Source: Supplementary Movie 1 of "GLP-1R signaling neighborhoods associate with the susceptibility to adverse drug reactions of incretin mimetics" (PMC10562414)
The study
The authors use biosensors in living cells to ask which signalling pathways the glucagon-like peptide-1 receptor (GLP-1R), a diabetes and obesity drug target, activates in which compartments with different drugs.

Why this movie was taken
It is a confocal time-lapse of live HEK293 cells transfected with GLP-1R and two fluorescent proteins, and treated with the peptide drug semaglutide (1 µM in the methods). Red is mRuby2-mGs, a mini Gs sensor that binds GLP-1R in the active conformation that binds Gs, so its position reports where active receptor is. Green is tdrGFP-Giantin, a Golgi apparatus marker. Expression levels may differ between transfected cells. It is a single merged two-colour view, 40x objective. The methods give one image every 15 s for 30 min, but the file has more frames than this implies, so the real timing per frame is unsure. No clock or scale bar is visible in the first and last frames, and the exact moment of drug addition is not given.

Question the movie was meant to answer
Where in the cell is the mGs sensor found, and does its distribution, including relative to the Golgi marker, change over time with semaglutide?

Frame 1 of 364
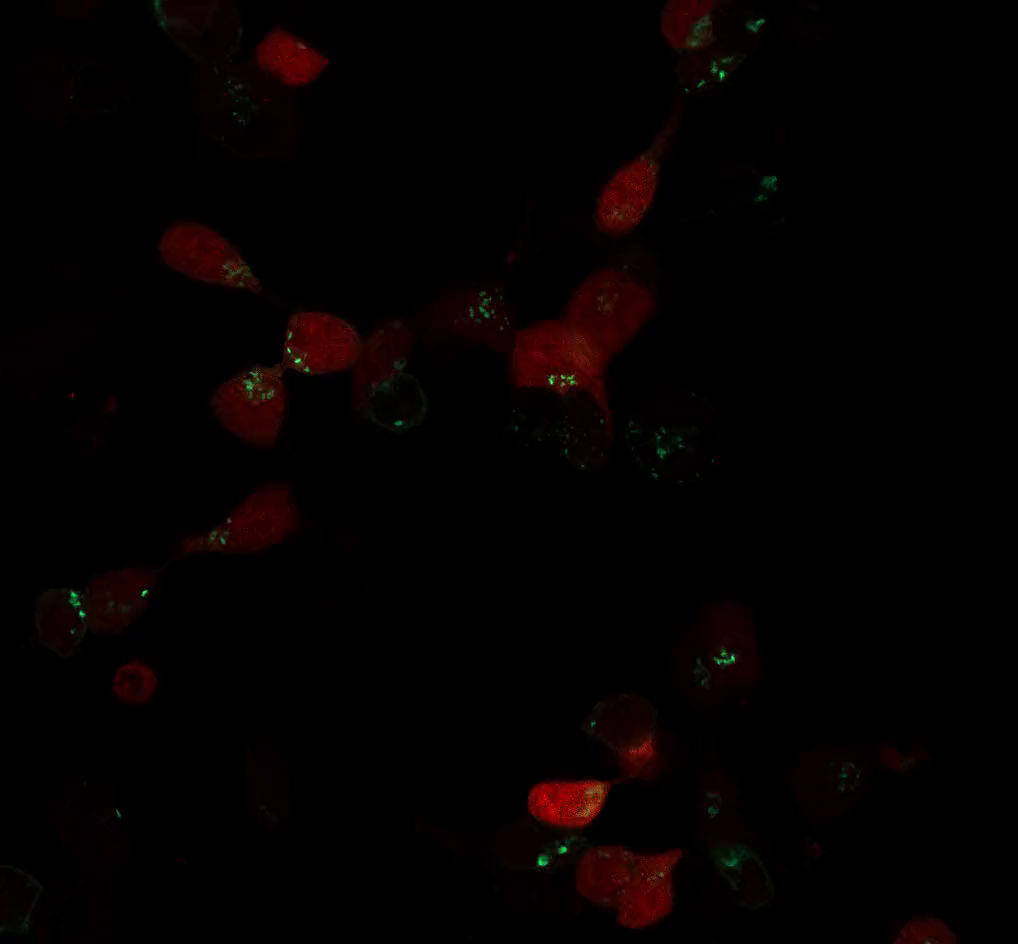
GLP-1R is a Gs-coupled receptor that couples peptide binding outside the cell to cAMP production inside. When an agonist such as semaglutide binds, the receptor's cytoplasmic side opens a pocket for Gs. Mini Gs is a trimmed, soluble Gαs that docks in that pocket; because it lacks a membrane anchor, it should stay in the cytosol until active receptor captures it. From other work, GLP-1R activates at the plasma membrane, then internalises into endosomes and can keep engaging Gs there. The experiment asks whether the sensor follows such a route, and whether any of it reaches the Golgi.

At this point most of the sensor appears to be free: mRuby2-mGs fills the cell bodies and their tapered processes fairly evenly, with no consistent rim at the plasma membrane and no clear clusters. That fits little active receptor, though the time of drug addition is unknown and a bright soluble pool could hide modest recruitment. Giantin marks compact groups of Golgi elements, often to one side of the cell, but in a few cells it is scattered or also faintly outlines the cell edge, perhaps from overexpression. The sensor is not visibly enriched there. Sensor level varies widely between cells, so each cell is best compared with itself over time.

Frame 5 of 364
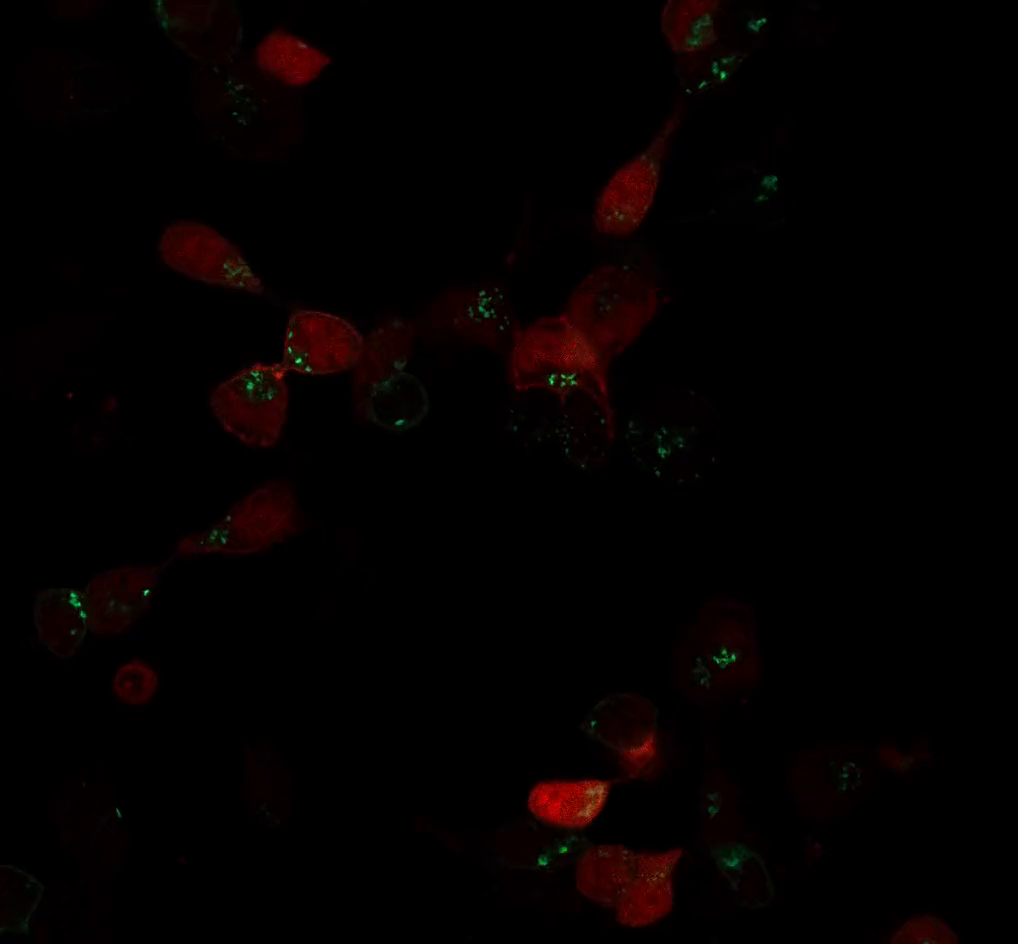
GLP-1R at the cell surface has begun switching into its Gs-binding state, and the cytosolic mini Gs is being captured there. From about frame 3, mRuby2-mGs starts to outline the plasma membrane of the joined pair of cells and of the central cluster, and by frame 5 these rims are sharper while the cell interiors have dimmed. Rim gain with interior loss points to the sensor relocating from a finite soluble pool. The cells hold their shape, so a focus shift is a poor explanation. Semaglutide has therefore probably just reached the cells, after a first frame close to baseline.

The sensor gathers most strongly where neighbours touch, perhaps because two receptor-bearing membranes lie side by side, and looks beaded along some free edges, which could be membrane folds or receptor clusters.

The response is uneven: the brightest cells still look filled, probably because their sensor outnumbers active receptors. Giantin-marked Golgi keeps its arrangement and gains no visible sensor.

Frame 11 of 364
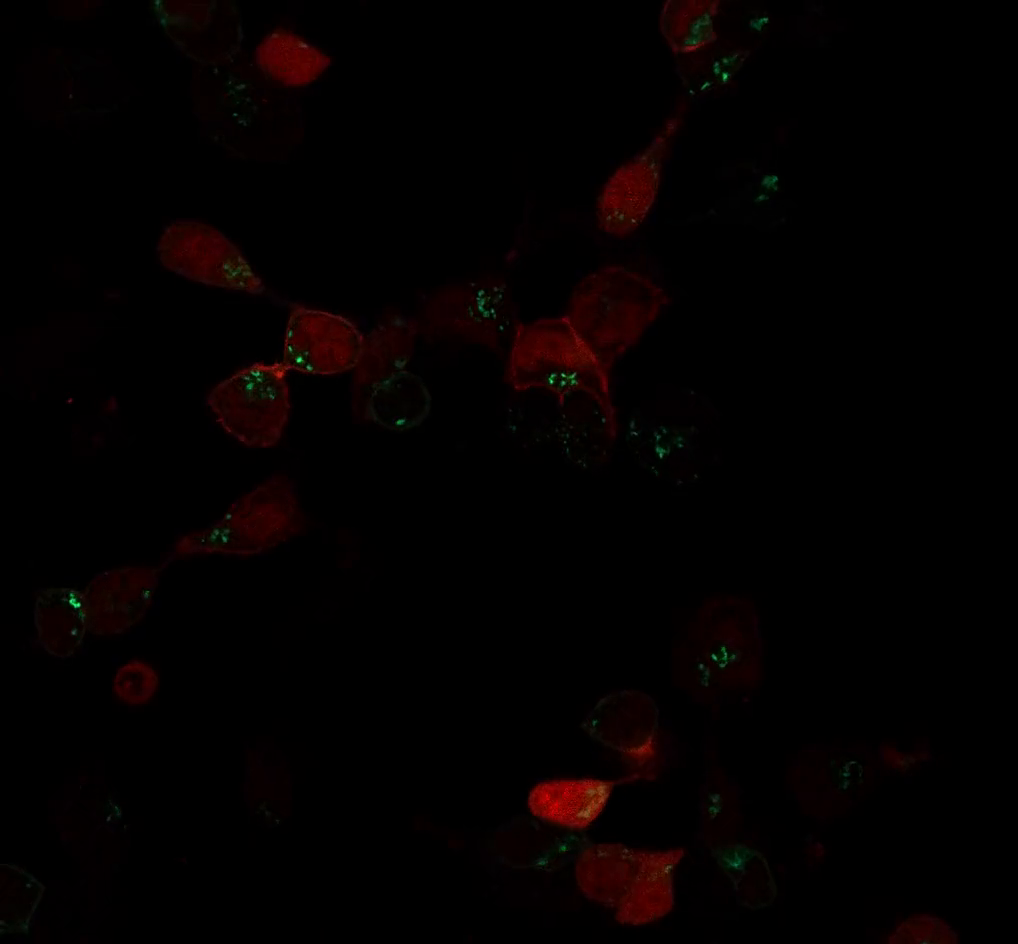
More surface GLP-1R is adopting its Gs-binding state, and recruitment of mini Gs is spreading to cells that lagged before. The clearest newcomer is the cell at the upper right of the central cluster: it was almost evenly filled at frame 5, but its interior dims gradually while a thin mRuby2-mGs rim emerges around its outer edge. The joined pair and the central cell keep sharpening their outlines, and the elongated cell below the pair gains a faint line along one side.

The cytosol is emptying before the rest of the cell. In the central cell, the upper cell of the pair and the elongated cell, the zone around the Golgi has darkened, while a large, rounded compartment beside it stays bright with a fairly sharp edge. This is probably the nucleus: sensor inside it must pass nuclear pores before it can meet receptor. In other work, mini G proteins without an export signal also fill the nucleus (PMC5949987), but no nuclear marker confirms it here.

The lag between cells probably reflects different receptor-to-sensor ratios, or uneven arrival of peptide. The brightest cells remain filled, as expected if free sensor is in excess. No clear sensor-positive vesicles appear inside the responding cells, and Giantin-marked Golgi gains no sensor, so detectable active receptor is still mainly at the plasma membrane.

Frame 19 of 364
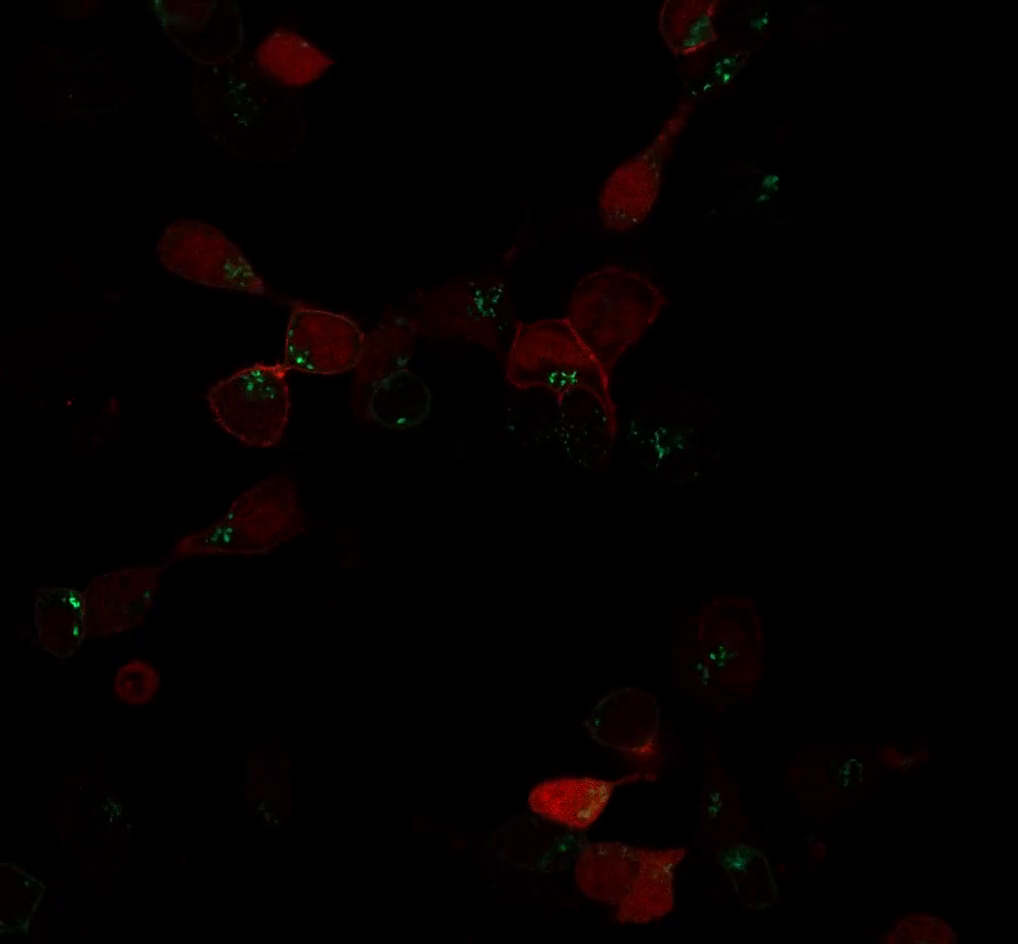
Surface GLP-1R keeps capturing mini Gs, but now as a slow, steady build-up after the quick onset. In the joined pair and the central cell, mRuby2-mGs rims grow sharper as the interiors dim further, most clearly in the lower cell of the pair. The upper-right cell of the central cluster now has a nearly complete rim, and a dim, isolated cell farther down and to the right has gained a faint outline. Even low sensor expression can therefore report recruitment, which supports the idea that the receptor-to-sensor ratio sets how visible the response is.

The slowing probably means that the freely reachable cytosolic sensor has largely been taken, leaving a slower source: the bright, rounded compartment, probably the nucleus, still stands out in the central cell and in the upper cell of the pair, and it is dimming only gradually. A binding limit set by active receptor may contribute. The brightest cells remain filled.

Giantin-marked elements shift slightly, as Golgi movement or small focus changes would cause, without gaining visible sensor. No distinct sensor-positive vesicles appear in the responding cells, so endosomal signalling is not yet detectable here.

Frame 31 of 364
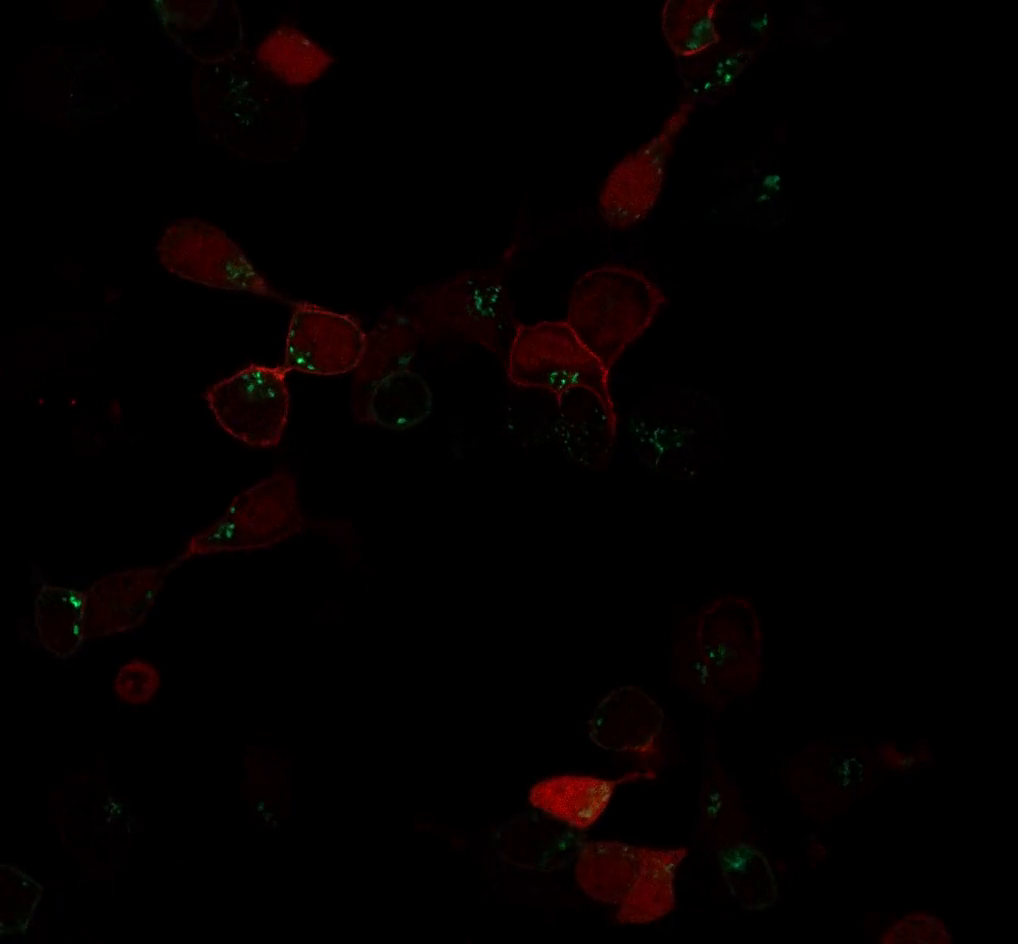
Mini Gs keeps moving from the soluble pool to active GLP-1R at the plasma membrane, gradually and now in some slower responders too. The spindle-shaped cell beside the joined pair has a faint mRuby2-mGs edge around an interior that is still well filled. The elongated cell below the pair and the dim isolated cell farther down gain clearer outlines. The joined pair and central cluster sharpen only modestly.

The rounded bright compartment, probably the nucleus, is now seen in more cells: the upper-right cell of the central cluster also shows a darker zone between its rim and a slightly brighter centre. In the central cell and the upper cell of the pair the same compartment persists with a clear border, but it is dimming in the central cell. Slow exit through nuclear pores, followed by capture at the surface, would explain this order. A small focus change would not readily keep the same border in place for so many frames, though no nuclear marker confirms the identity.

The brightest cells still look filled. Giantin-marked Golgi gains no distinct sensor, and no clear sensor-positive vesicles appear inside responding cells.

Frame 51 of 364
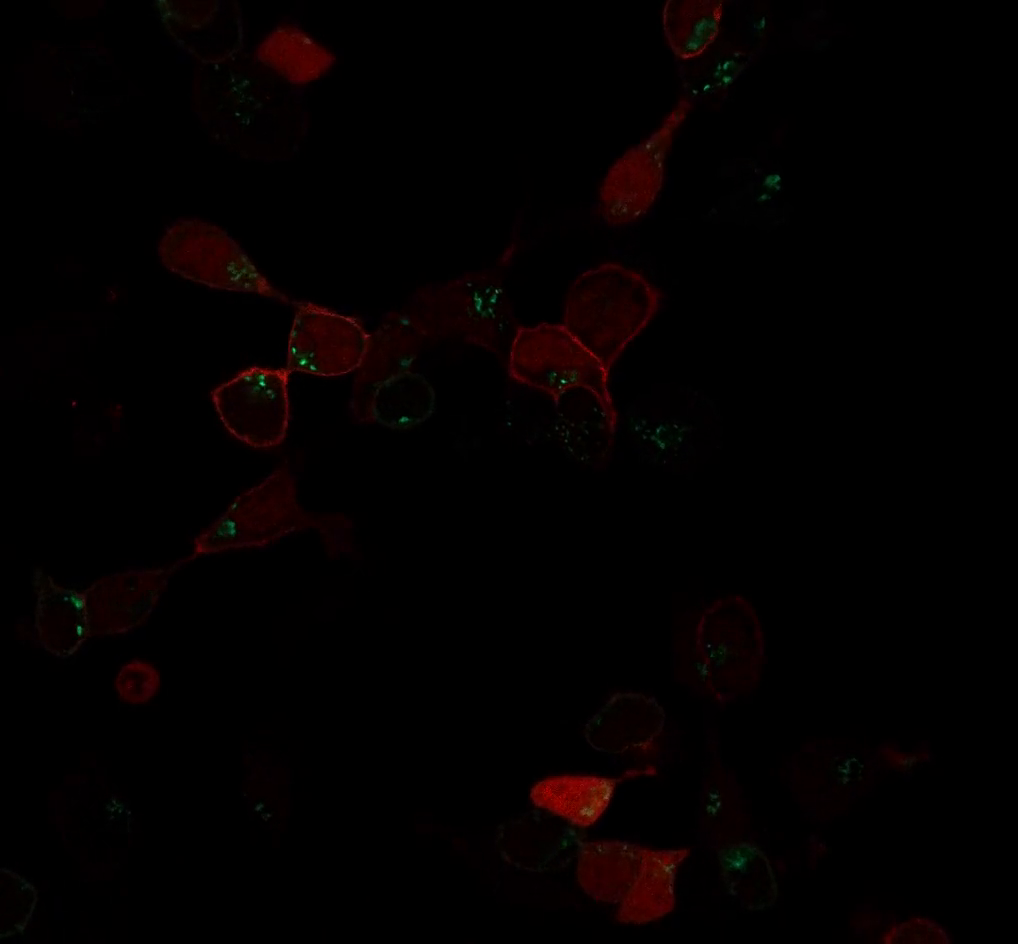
Active GLP-1R is holding mini Gs at the plasma membrane, and the redistribution is now slow: occupancy rises slightly in cells that had already responded. In the lower cell of the joined pair, the mRuby2-mGs rim becomes more continuous while the interior darkens further, so this cell has probably committed most of its free sensor. The dim isolated cell farther down now has a more complete outline.

The upper cell of the pair and the central cell keep a substantial soluble pool beside clear rims. Most of it sits in the rounded compartment that is probably the nucleus, while the zone around the Golgi is darker, and in the central cell it is still falling. Slow nuclear exit therefore probably holds back recruitment there at least as much as a shortage of active receptor. In the upper-right cell of the central cluster the brighter centre stands out less, as expected if its sensor is draining too.

The persistent rims argue against large net loss of active receptor from the surface so far. Some internalisation could still be hidden by the soluble sensor, but no distinct sensor-positive vesicles appear, and Giantin-marked Golgi shows no clear enrichment.

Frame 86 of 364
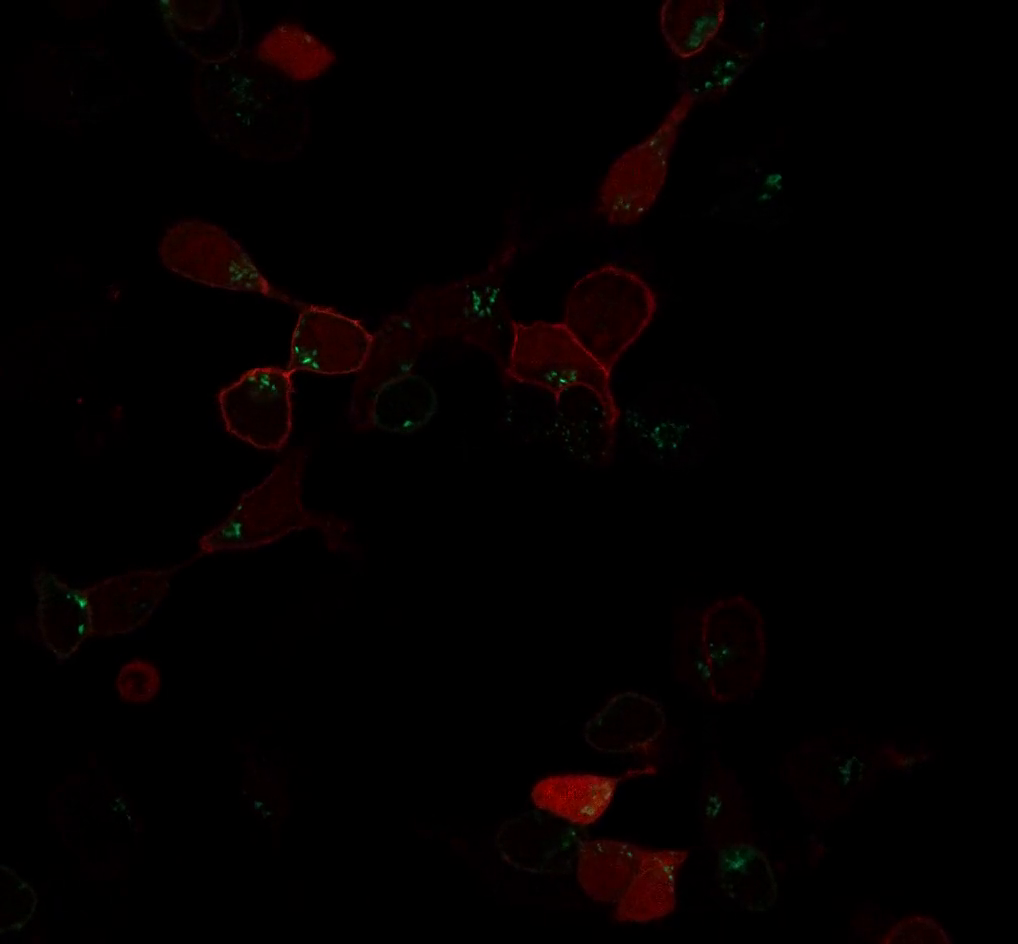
Active GLP-1R keeps drawing mini Gs to the plasma membrane, slowly, and several cells are still short of a steady state. The upper-right cell of the central cluster shows a crisper, more continuous mRuby2-mGs rim while its interior dims and looks more uniform. The central cell and the upper cell of the joined pair also go on losing signal from the rounded compartment that is probably the nucleus, so its border with the cytosol fades. This continued draining argues that slow nuclear exit, not a ceiling on active receptor, has limited recruitment there.

The lower cell of the joined pair has reached a plateau earlier, with a strong rim around an already dark interior. That rim now looks smoother, perhaps because membrane folds relaxed as the cell edge moved slightly. The brightest cells remain filled and hold their brightness, so photobleaching is a poor explanation for the draining elsewhere.

If receptor is internalising, surface supply or continued activation keeps pace well enough to preserve the rims. No distinct sensor-positive vesicles appear. Giantin-marked Golgi gains no clear sensor in the central cell, where the Golgi zone is still darker than the rest of the interior.

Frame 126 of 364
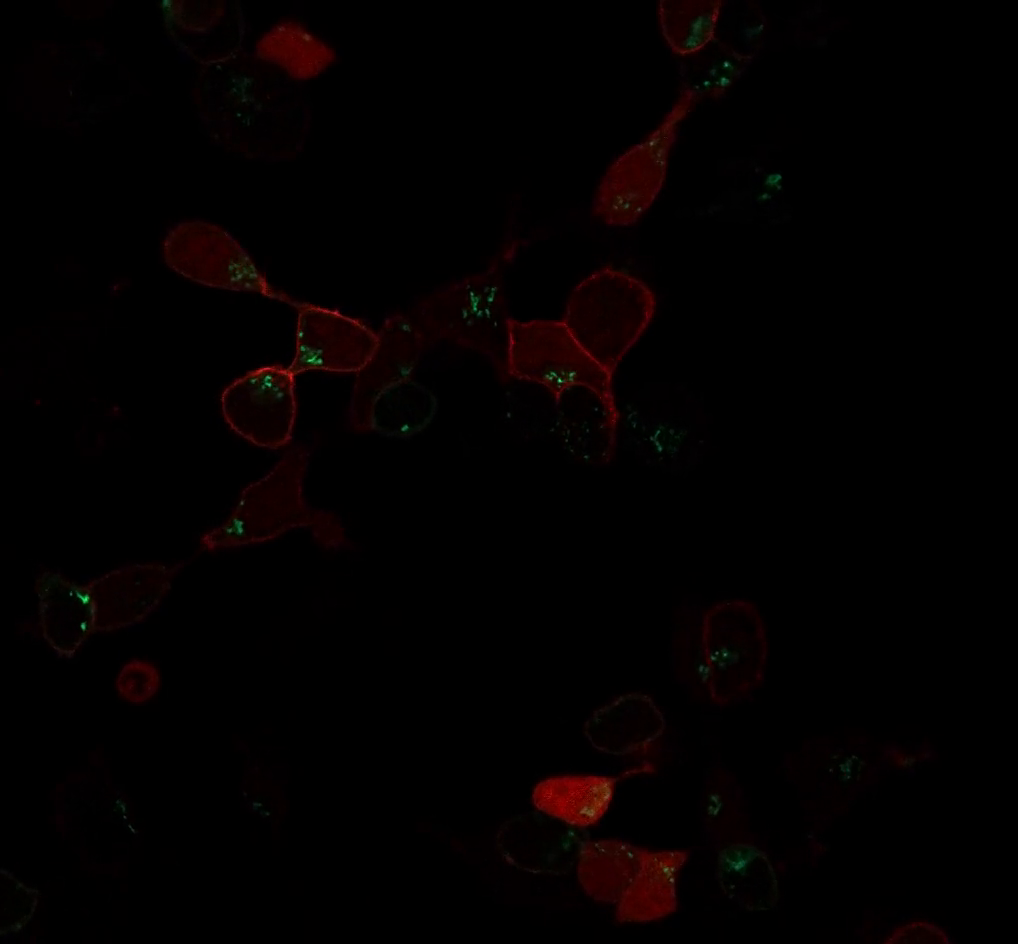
Active GLP-1R is still holding mini Gs at the plasma membrane, and slow capture goes on in cells that kept a soluble pool. The upper cell of the joined pair shows this best: its interior gradually dims while its mRuby2-mGs rim persists, and the spindle-shaped cell beside it now has a clearer, thin outline. The central cell's interior becomes more even as the probable nucleus drains to the level of the cytosol.

A first, weak hint of sensor near the Golgi appears. In the central cell, the Golgi zone stops being darker than the rest of the interior, and in the dim isolated cell farther down small sensor-positive spots sit at the Giantin-marked elements. Giantin itself also brightens in both cells, so Golgi moving into focus, with some marker bleed-through, could produce this; active receptor arriving at the Golgi or nearby endosomes is possible but not yet shown.

The pair also changes shape slowly, the upper cell tapering toward its neighbour and the lower cell rounding, probably ordinary cell motility. Rims stay strong, and a few small bright spots beside the contact in the lower cell could be folded membrane or endosomes.

